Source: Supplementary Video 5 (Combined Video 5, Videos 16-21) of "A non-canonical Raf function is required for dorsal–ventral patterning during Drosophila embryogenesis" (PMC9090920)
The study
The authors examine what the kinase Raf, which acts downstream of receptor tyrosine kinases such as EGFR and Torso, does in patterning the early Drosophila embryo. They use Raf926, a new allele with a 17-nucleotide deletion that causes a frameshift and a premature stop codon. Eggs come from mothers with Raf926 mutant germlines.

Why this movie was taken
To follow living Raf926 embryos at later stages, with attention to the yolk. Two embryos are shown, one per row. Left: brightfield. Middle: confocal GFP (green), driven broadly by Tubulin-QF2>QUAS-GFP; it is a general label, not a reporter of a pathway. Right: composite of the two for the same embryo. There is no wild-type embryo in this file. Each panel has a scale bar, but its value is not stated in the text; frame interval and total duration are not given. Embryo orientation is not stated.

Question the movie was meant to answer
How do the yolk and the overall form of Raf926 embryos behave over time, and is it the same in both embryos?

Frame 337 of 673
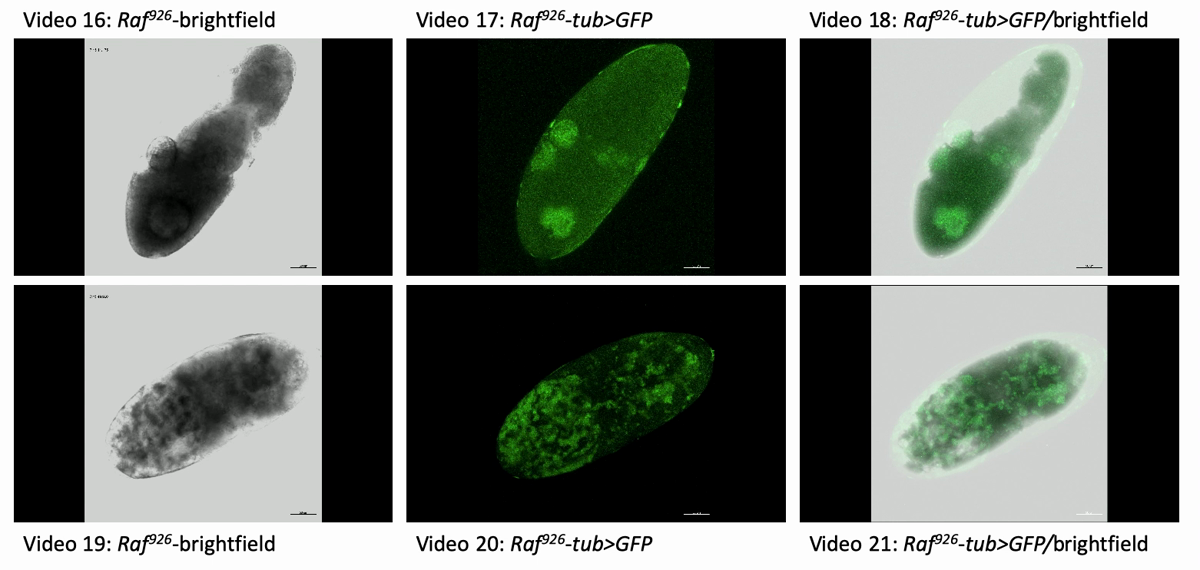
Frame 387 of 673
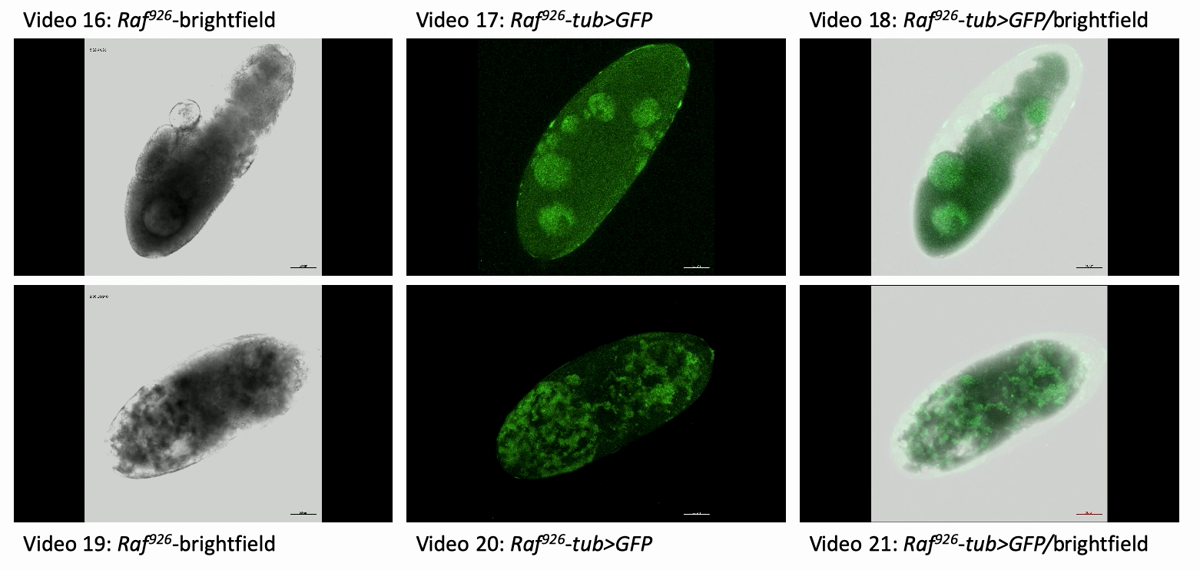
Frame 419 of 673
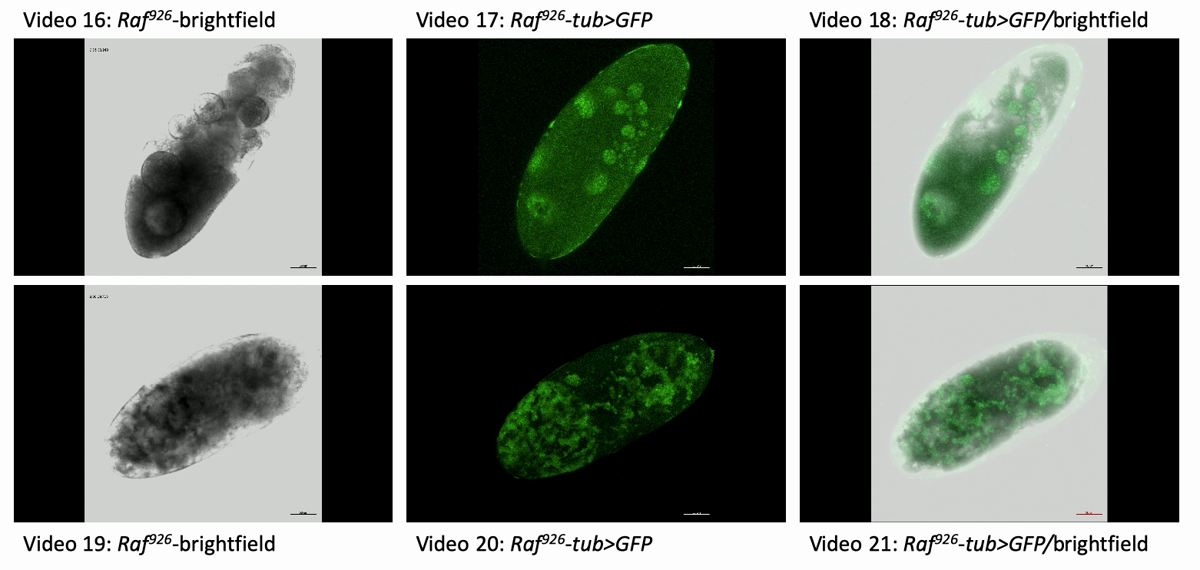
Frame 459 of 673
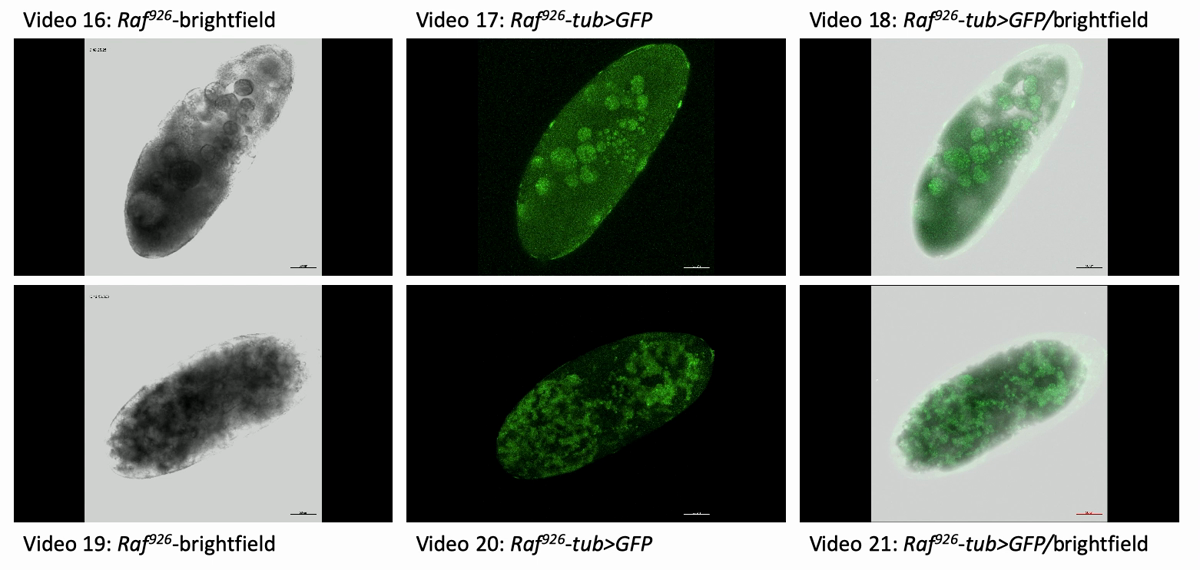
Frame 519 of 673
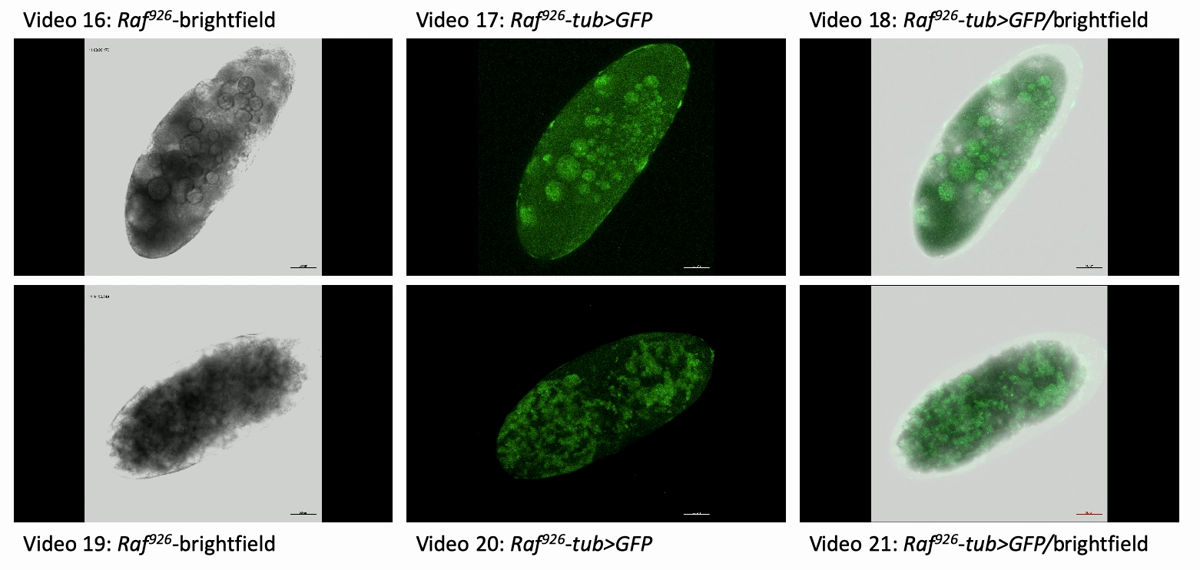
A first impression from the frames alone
Some giant bodies look like hollow, fluid-filled cysts and not solid yolk. Seen: one extruded sphere becomes almost transparent, with a thin sharp wall and a small granular clump (frames 373-387), while neighbours stay granular. Late GFP bodies near the pale lobe show a brighter rim or spots around a darker core. Established: closed polarised epithelia can pump fluid and inflate into vesicles. Inference: fragments of the blastoderm epithelium or of a failed gut primordium may reseal as cysts after losing attachment. Giant blebs or yolk-cell fragments with settled contents would look similar.

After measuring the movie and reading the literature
One clear "hollow" ball is filled with fluorescence
In one fly embryo made from Raf-mutant eggs, a ball pushed out of the embryo looks like an empty bubble in ordinary light, but when the out-of-step video panels are lined up the same ball shines through its whole interior, so it is more likely a yolk-poor blob of ejected material than a fluid-filled cyst.

What would decide the question cannot be tested here: there is no membrane, nuclear or junction marker, no z-stack and no dye. The claim below concerns one clear sphere, in one of two embryos.

In brightfield a thin-walled ball emerges at the old waist over frames 337-397 with a small granular clump. Its fitted radius stays between 13 and 16 px without steady swelling. Part of its "becoming transparent" is movement off the dark yolk, and it looks dark again over the pale lobe. Off the embryo it truly transmits most light, so it is poor in yolk.

The file obscures what fills it, because the brightfield panel lags the GFP panel. Matching the sphere's position independently gives a lag of two updates, with a 4.0 px median mismatch; one of seven updates fits three instead. With that correction, the same ball is a filled green disc. Its haze-subtracted core/shell ratio is 0.86-1.51 in nine of nine updates, whereas a simulated empty shell has a centre at most 0.37 of its rim. Three early updates do lean slightly toward a brighter rim, while the ball still lies against the embryo. Six later ones do not, even at the most hollow position a search can find.

The same test does detect dark cores. It recovers the ring at the lower pole and the late ring of spots near the pale lobe. The first reader's late rimmed body is therefore real, and my automatic count of 2 of 46 body-frames was too low because it missed that ring. The lower-pole hole comes and goes between updates, and a similar body appears in Supplementary Video 1. Focus, an embedded yolk clump, a ring of separate small bodies or a small lumen could all explain these, and my brightfield comparison did not separate them.

For the extruded sphere, the simplest reading is ejected yolk-cell or cytoplasmic material that has rounded up with little yolk. A swollen dying bleb is a close rival. A fluid-filled cyst fits poorly, unless its fluid is itself fluorescent. Whether the green is GFP or autofluorescence is unresolved.

The paper cites these very videos for yolk ejection to the exterior. None of the figures opened shows stills of them, and no passage found describes clear spheres. Searches found no closer paper, but the cited Opto-SOS work could not be opened. This is a detail of a reported phenomenon.

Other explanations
(1) Fluid-pumping epithelial cyst, about 0.08 for the sphere: predicts a dark lumen and swelling, neither measured; a lumen holding fluorescent fluid is not excluded.
(2) Swollen dying cell or tissue bleb full of fluorescent cytosol, about 0.22: fits transparency, filled signal and the paper's "tissue death"; not separable here from the favoured reading.
(3) Multicellular aggregate or gut remnant, about 0.05 for the sphere. For the lower-pole body and the late ring of spots, which really do have dark cores, a small lumen, an embedded yolk clump, a ring of separate small bodies or focus change all remain open; brightfield-GFP correlation did not discriminate.
(4) Loss of dark background explains part of the apparent clearing, not the sphere or its wall.

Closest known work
PMC9090920 (opened): nearest known; same movie and yolk ejection reported. What is left is a detail: one clear sphere that is filled with fluorescence, and the lag between panels. The Opto-SOS work it cites for yolk "popping" (ref. 93) was not found and not opened. PMC5136136 (opened by passages): maternal epithelial-polarity mutants; no cysts or extruded yolk in the passages returned. PMC5180163 and PMC5829512 (abstract openings only): crumbs/stardust loss of epithelial integrity; different genotype, no ejected spheres described there.

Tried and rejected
Same-frame brightfield/GFP comparison: rejected, panels out of step. GFP centring on the brightest point biases toward filled; replaced by threshold centroids (33) and then by a search for the most hollow position (40). Circle fit at frame 353 failed in a check (R 10.5). Automatic late-body detection missed a ring that the eye and a targeted test both find (20, 40). Brightfield-GFP correlation inside the lower-pole body: positive at all lags, uninformative (33). Time stamps: crop missed them (7) and panel stamps are unreadable, so no minutes are given. Frames 1 to about 43 and 609-673 hardly change (3), so the end of the 336-653 window is frozen video, not a stable state.

